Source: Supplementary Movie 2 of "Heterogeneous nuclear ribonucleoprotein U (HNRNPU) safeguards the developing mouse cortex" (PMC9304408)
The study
HNRNPU is a nuclear protein that takes part in RNA splicing and chromatin organization. The authors inactivate its gene in mouse cortical cells, in the embryo and in culture, to learn what it does in brain development.

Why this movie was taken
It is one of four recordings of primary cultures from E13 Hnrnpu fl/fl cortices, which differ in the Cre plasmid (none, or one of three promoters). Here Cre is constitutive (CAG::NLS-Cre-GFP), electroporated with a dual-colour Cre reporter. Cre truncates Hnrnpu. Green: reporter ZsGreen, expressed before excision; the Cre plasmid also carries GFP, so green may come from either. Red: reporter mCherry, expressed after Cre excises ZsGreen. Yellow is green and red overlapping. Red reports Cre activity, not HNRNPU level directly. Live spinning-disk confocal, begun 24 h after plating; one frame every 5 min, printed clock 0:00 to 4:55 h. Scale bar 20 µm.

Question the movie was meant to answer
How do cultured cortical cells behave over about 5 h when Cre is expressed constitutively, and do cells showing the red reporter differ from the others?

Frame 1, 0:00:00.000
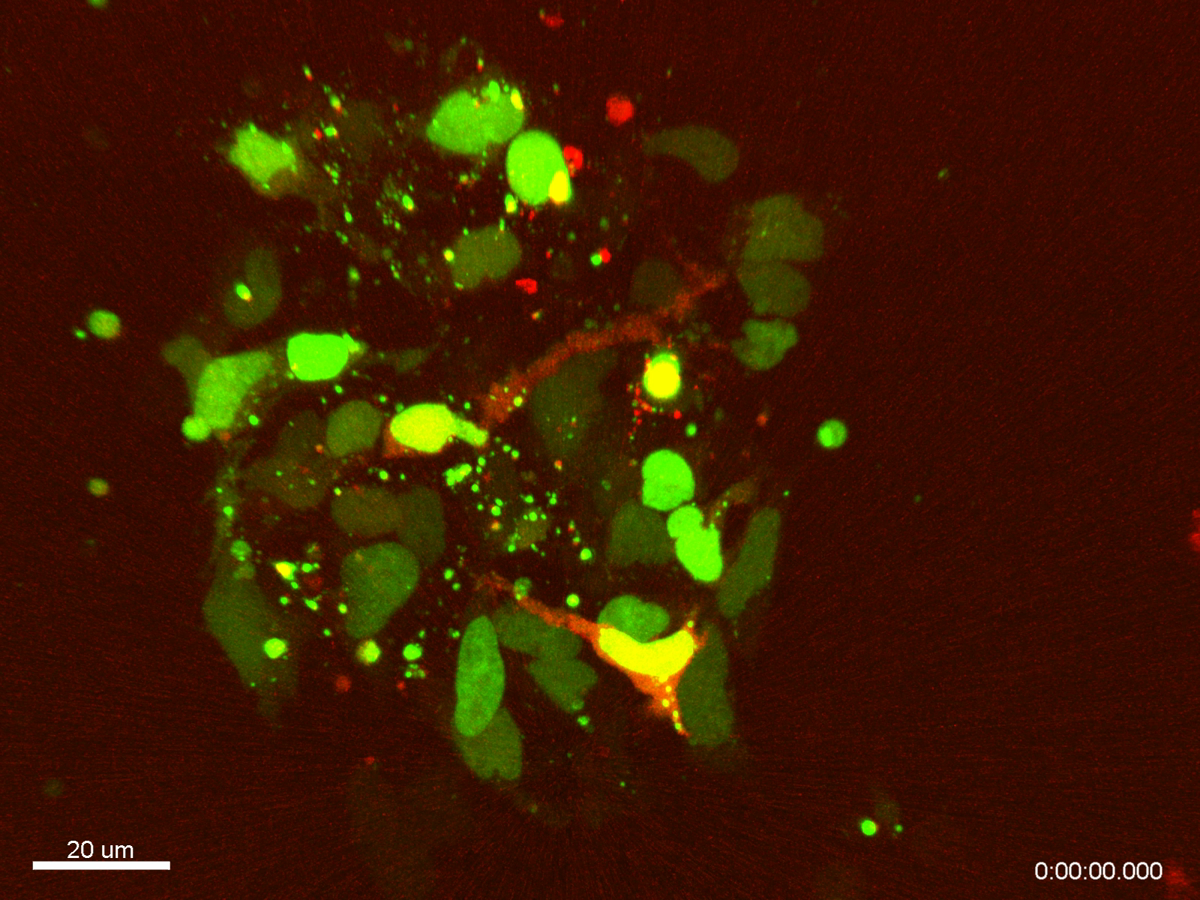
The system is a cluster of primary cells from E13 mouse cortex, an age at which the tissue contains dividing progenitors and newborn neurons; no marker here tells them apart. Their nuclei normally contain HNRNPU, which helps process RNA and organize chromatin. Constitutive Cre truncates the floxed Hnrnpu gene and, separately, switches the reporter from ZsGreen to mCherry. Existing HNRNPU, and ZsGreen made earlier, can outlast the DNA changes, so mCherry marks Cre activity rather than measured protein loss.

One day after plating, Cre has already acted in a few cells. Two show clear mCherry in cytoplasm and processes: one has a curved body and several branches, the other appears to own a process some 40 µm long, so having recombined does not yet prevent a spread, polarized shape. Both keep strong ZsGreen/GFP in a compact, probably nuclear region, and most neighbours show it in smooth, nucleus-sized ovals of varying brightness. In the recording without Cre, ZsGreen instead fills bodies and processes, so most signal here is probably nuclear GFP from the Cre plasmid. Many cells without visible mCherry therefore probably carry Cre, and are not an untouched comparison group.

Some cells may already be dying: a compact double-positive sphere about 5 µm across sits beside small mCherry fragments, and puncta litter the cluster. Dissociation and electroporation could cause this too, so the test is whether intact mCherry cells collapse next.

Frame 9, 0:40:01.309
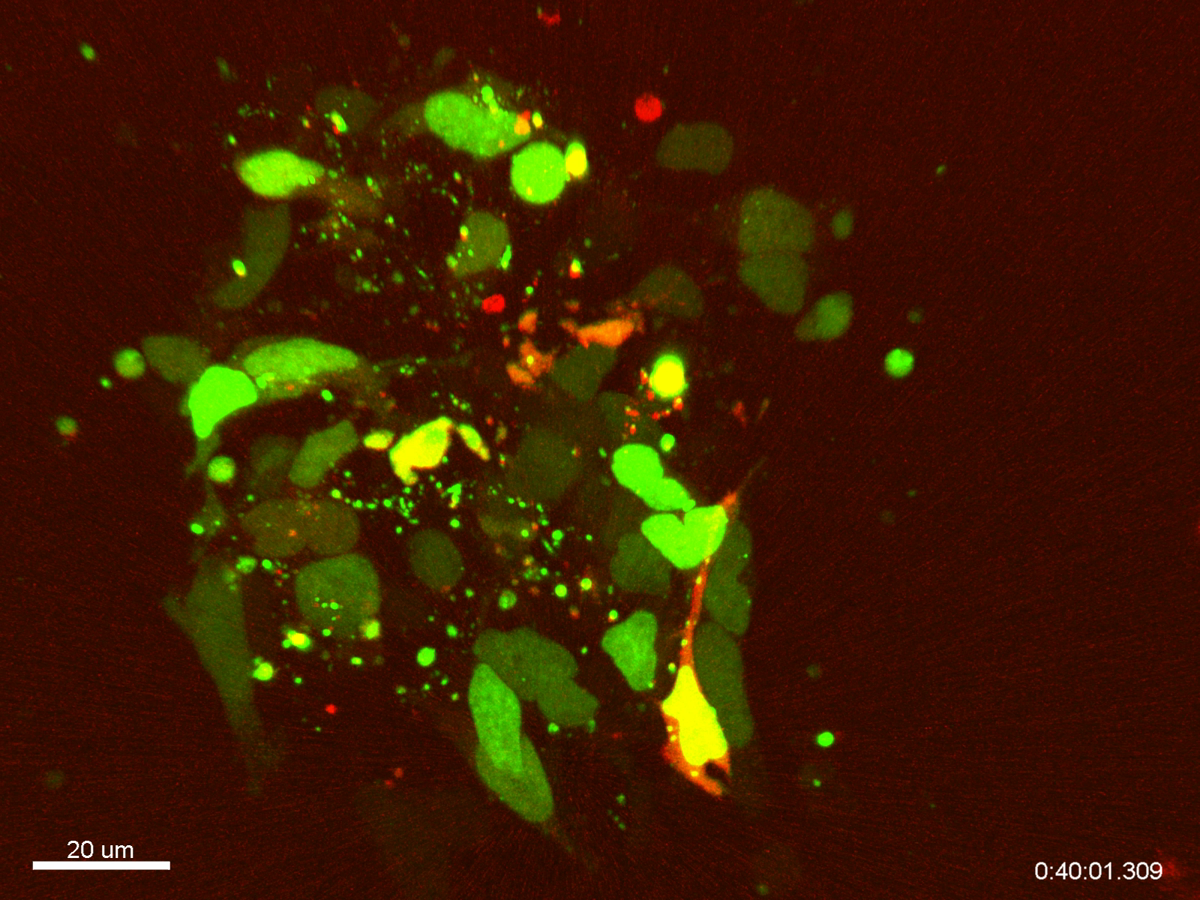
The two mCherry cells take different courses. The one with the long process is dying, probably by apoptosis: within 15 minutes its smooth body becomes irregular while the process shortens, thickens and brightens, and by 35 minutes the process has split and the body has broken into lobes. The brightening is probably shrinkage concentrating existing mCherry rather than new expression. Because body and process fail together, they probably did belong to one cell.

The other recombined cell stays intact and repolarizes. It loses its old process, which thins and leaves beaded remnants, while a new one already visible at 5 minutes grows past its neighbours to about 30 µm and the body realigns with it. Such rapid remodelling needs a working cytoskeleton, so Cre activity does not mean immediate collapse.

ZsGreen/GFP-only cells mostly keep smooth outlines, and two neighbours slide past each other. That argues against culture-wide collapse, but one death cannot separate HNRNPU loss from Cre, plasmid or light stress.

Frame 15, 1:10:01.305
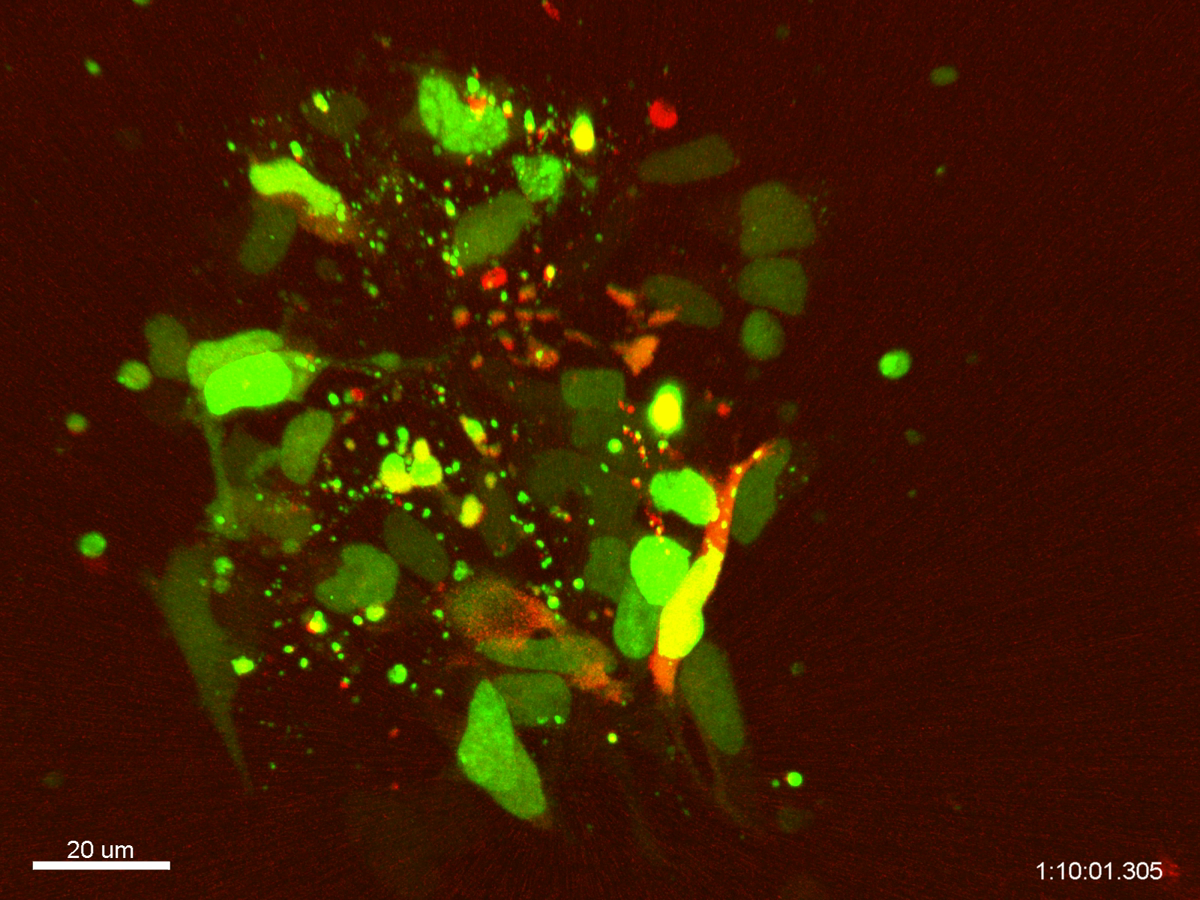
The surviving recombined cell is now moving its nucleus into its new process, much as migrating neurons do in nucleokinesis. The process thickens by 0:50 while the body stays put. The nuclear region then stretches and advances about 15 µm by 1:10 as the rear draws in. Microtubule and actomyosin forces probably drive this, so Cre activity is still compatible with coordinated motility.

The other mCherry cell completes its collapse: its body breaks into compact spheres and its process into separate pieces, strengthening the case for apoptosis.

Death is probably not confined to mCherry cells. A round ZsGreen/GFP-only cell stays smooth until 1:00, then turns small, mottled and ragged within five minutes. It may carry Cre without visible mCherry, or be dying from general stress.

Granular mCherry also emerges around ovals in the lower cluster, clearest from 1:05. New reporter expression is possible, but its rapid appearance and shifting outline suggest a recombined cell creeping into the focal plane.

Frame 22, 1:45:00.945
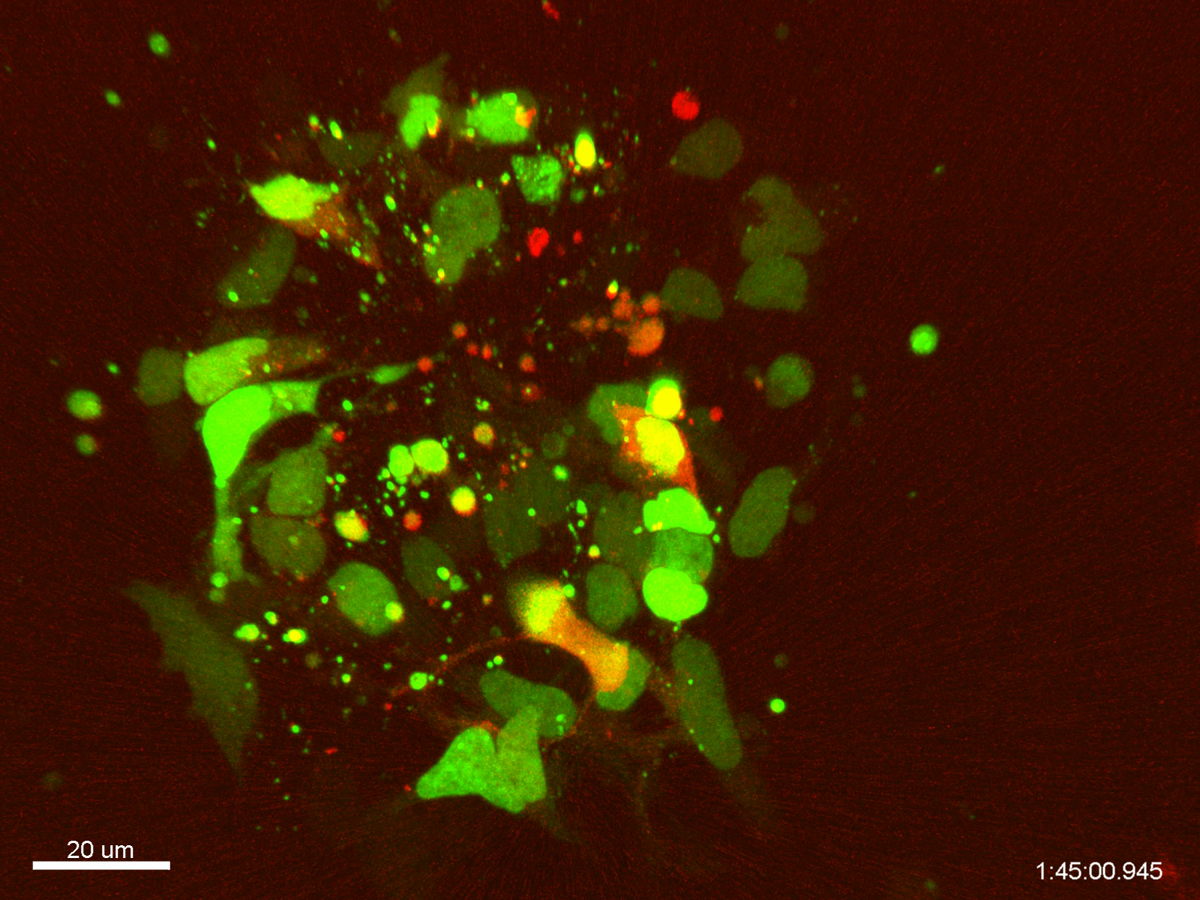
A ZsGreen/GFP-bright cell at the top of the cluster divides, confirming that at least one of these cells was a cycling progenitor. Its signal breaks into clumps by 1:15, forms a ring with a dark centre at 1:20, and separates into two masses by 1:35, as expected of chromosomes congressing and then parting in anaphase; chromatin-bound Cre-GFP probably outlines them. It shows no clear mCherry, so this does not test recombined cells. Its mottling resembles the ragged neighbour that I called dying: that cell still has not separated after 40 minutes, so stalled mitosis is also possible.

The surviving mCherry cell turns. Its nucleus advances another 15–20 µm by 1:20, then a broad second process spreads backward; by 1:45 the nucleus has squeezed into it and the former leading process is gone, so the cell can still choose between competing branches.

The lower mCherry cell resolves into an elongated body with a thin process, supporting movement into focus. The dead cell's fragments merely round up.

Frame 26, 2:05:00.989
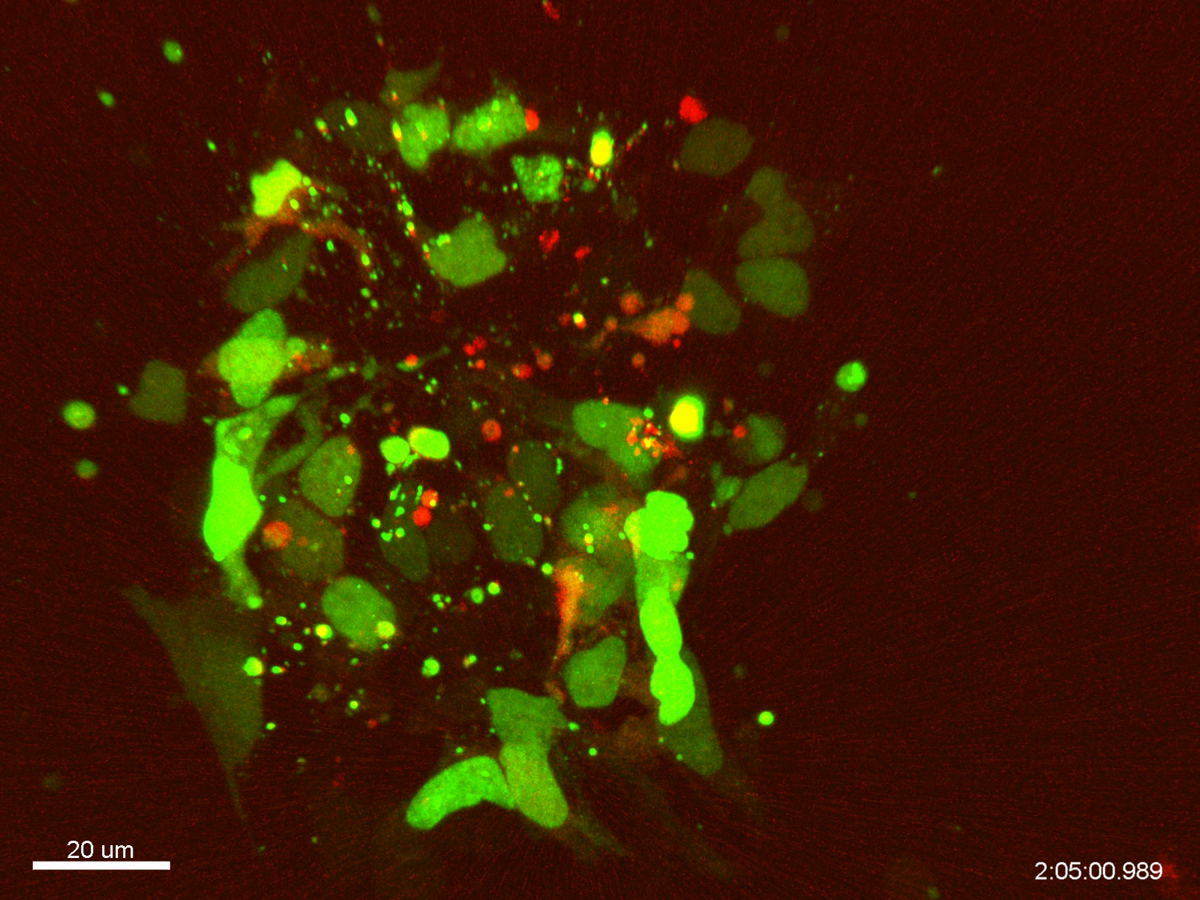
The migrating recombined cell followed since the start disappears, and the movie does not show whether it died. It had reached the bright double-positive sphere at 1:45; it then draws in its processes and compacts by 1:55, and five minutes later its double-positive nuclear region and almost all its mCherry are gone. Apoptosis is possible, but the small mCherry grains left there were beside the sphere from the beginning, and no nuclear fragments remain, whereas the earlier dying cell left pieces for over an hour. Leaving the focal plane is at least as likely, with sudden lysis or detachment as alternatives.

The lower mCherry cell stretches, pinches into a dumbbell by 2:00 and then loses its terminal bulb. Its ZsGreen/GFP-rich end fades too, so it could be either degenerating or sliding out of the plane. A third recombined cell, at the upper edge, still extends branched processes. Its mCherry was barely visible at 0:00 and has climbed steadily since, so the reporter appears to be switching on during the recording without immediate harm.

ZsGreen/GFP-only cells stay intact. One in the right-hand column pushes out a tapered process at 1:50, and its body follows about 15 µm, becoming lobed by 2:05, probably as its nucleus squeezes past neighbours. The two masses from the earlier division smooth into ovals, consistent with daughter nuclei re-forming. The ragged cell beside them remains undivided.

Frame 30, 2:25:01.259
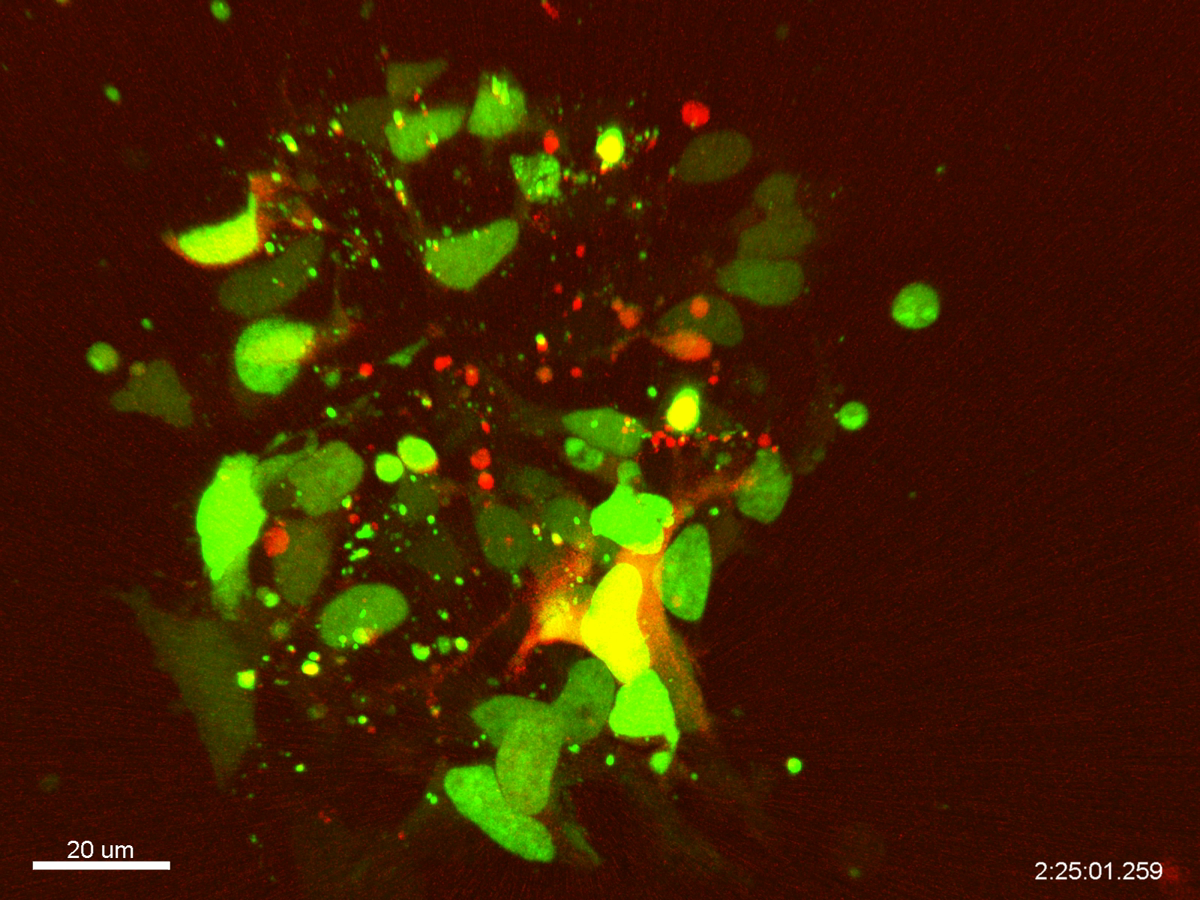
The lower recombined cell, or one overlapping it, comes back into the plane intact, so my suggestion that this cell might be degenerating now looks less likely. A smooth double-positive nuclear region appears within broad mCherry cytoplasm by 2:15, too fast for new expression and close to where the lower cell's nuclear region had faded. It then elongates and shifts about 9 µm toward the right-hand column by 2:25 while fine processes extend. Cytoplasmic mCherry may come from more than one overlapping cell, and one of these could even be the migrating cell lost from beside the bright sphere; the frames cannot decide.

The recombined cell at the upper edge is moving too: its body slides about 10 µm outward and flattens into a crescent with a pointed front, probably as its nucleus is squeezed forward. Cre-active cells thus still polarize and migrate. The mCherry grains beside the bright sphere spread into a row, probably old debris pushed along by moving neighbours.

In the right-hand column, the lobed ZsGreen/GFP-only cell pours its contents into the leading lobe by 2:15, then compacts, leaving a small tail, as expected once a nucleus clears a constriction. The ragged cell remains undivided.

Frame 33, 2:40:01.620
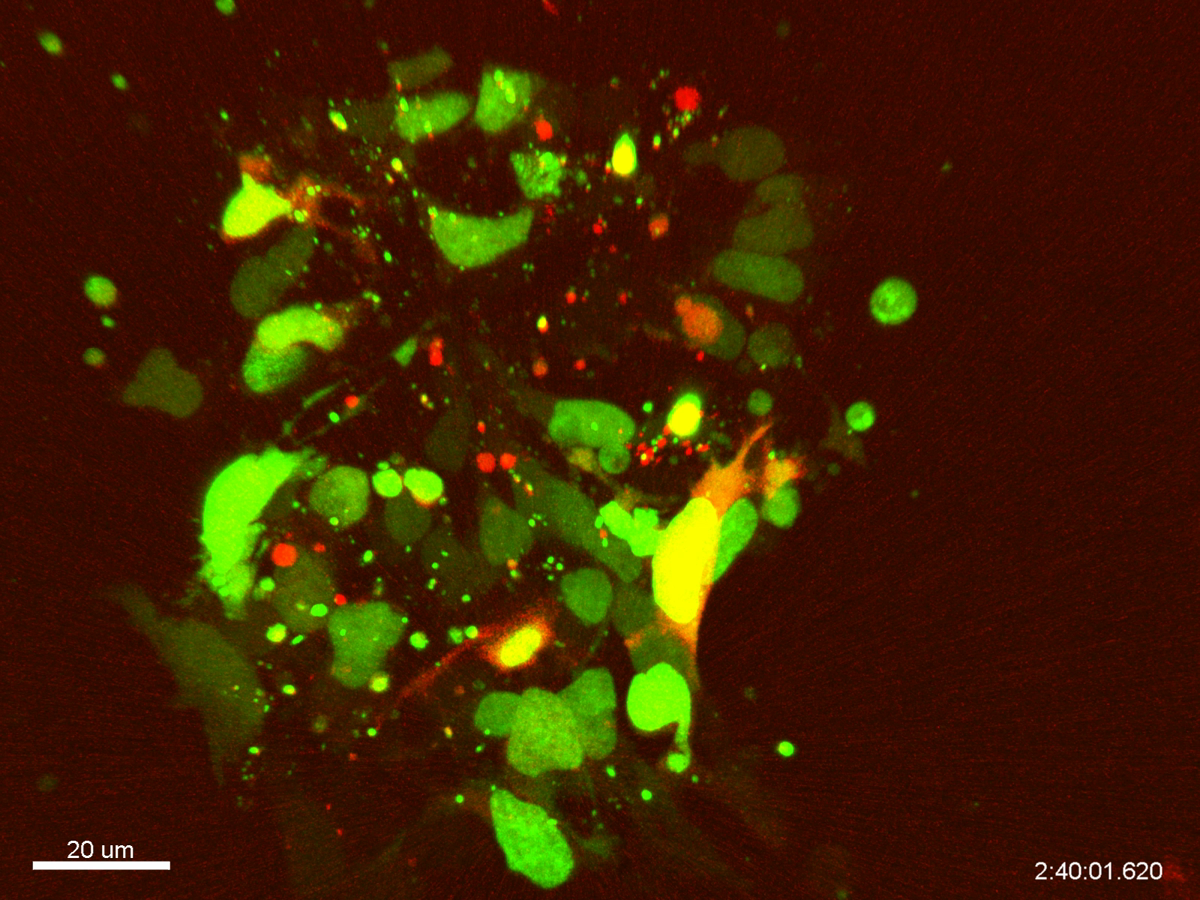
The lower mCherry mass resolves into two living recombined cells, confirming the overlap suspected earlier. One completes a nucleokinesis-like step: its double-positive nuclear region stretches into a dumbbell by 2:30, keeps a narrow rear lobe at 2:35, then gathers into a smooth oval about 14 µm farther on by 2:40. The leading process thickens toward the right-hand column as the trailing process withdraws, probably through pulling from the front and contraction behind. The other cell separates with its own compact double-positive nucleus and a tapering process.

The recombined cell at the upper edge draws its body back inward and its outward point disappears, so the earlier advance was not sustained migration.

Beside the moving nucleus, a bright ZsGreen/GFP-only cell becomes scalloped and then shrinks into clumped lobes. Death is possible, but so are deformation by its neighbour and partial loss from focus. Over this interval, then, intact mCherry cells fare no worse than others. The ragged cell remains undivided.

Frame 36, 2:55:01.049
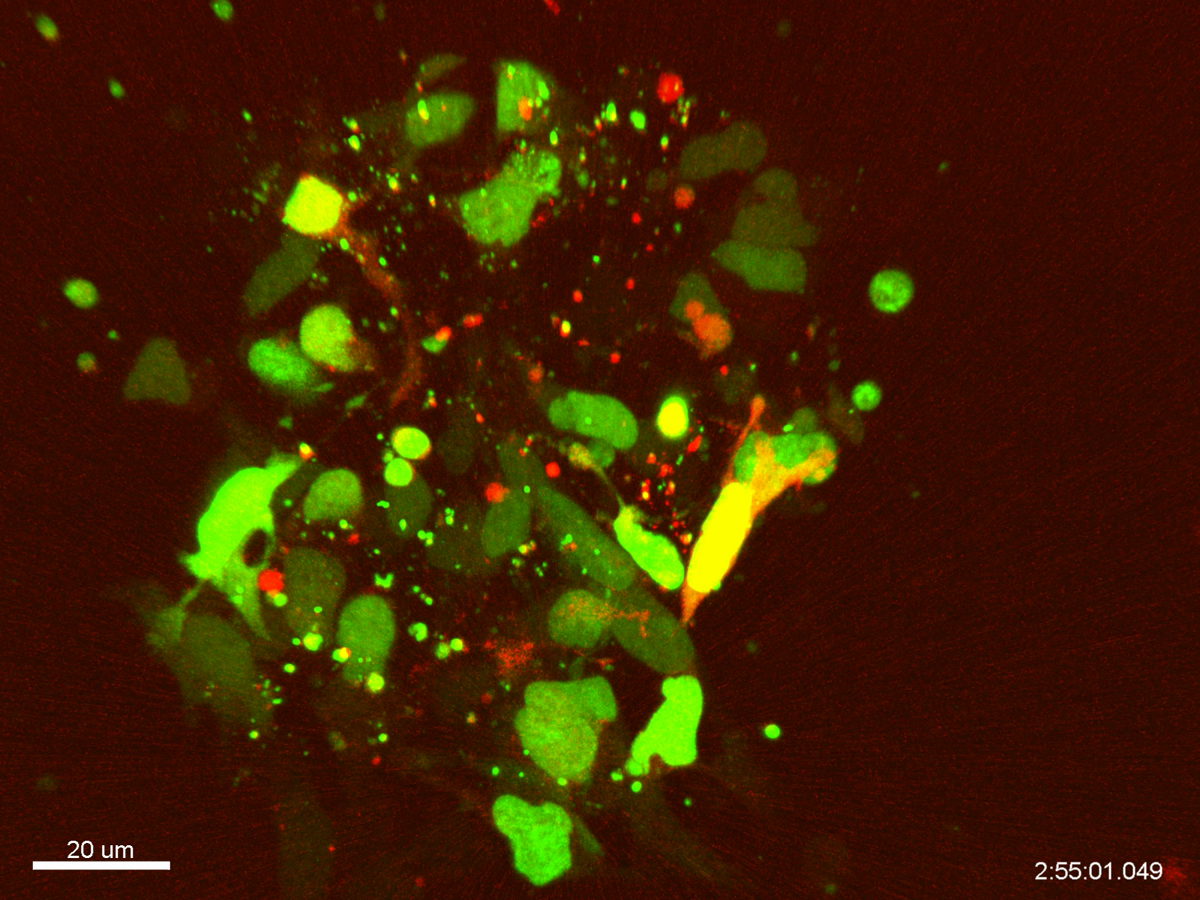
Recombined cells are still migrating. The upper-edge cell reverses its outward excursion: its double-positive nuclear region jumps about 7 µm inward between 2:45 and 2:50, then pauses while an mCherry process reaches some 25 µm into the cluster. This stop-and-go pattern fits nucleokinesis behind a newly chosen leading process. The cell bordering the right-hand column keeps advancing more slowly, by 5–6 µm. Its nucleus narrows as its front forks into a slender branch and a broad one spreading over neighbours, while its rear shortens. Its ZsGreen/GFP stays confined to the nucleus, so the nuclear barrier is intact.

The other lower recombined cell loses its compact nucleus from view within five minutes, leaving a thin, frayed mCherry patch. With no nuclear fragments appearing, the nucleus probably rose out of the plane while cytoplasm stayed spread here, though death is not excluded.

The scalloped ZsGreen/GFP-only cell smooths into a spindle with a fine process, which favours deformation over death. It is still smaller in the plane than before it became scalloped, so this is not settled. The ragged cell remains undivided.

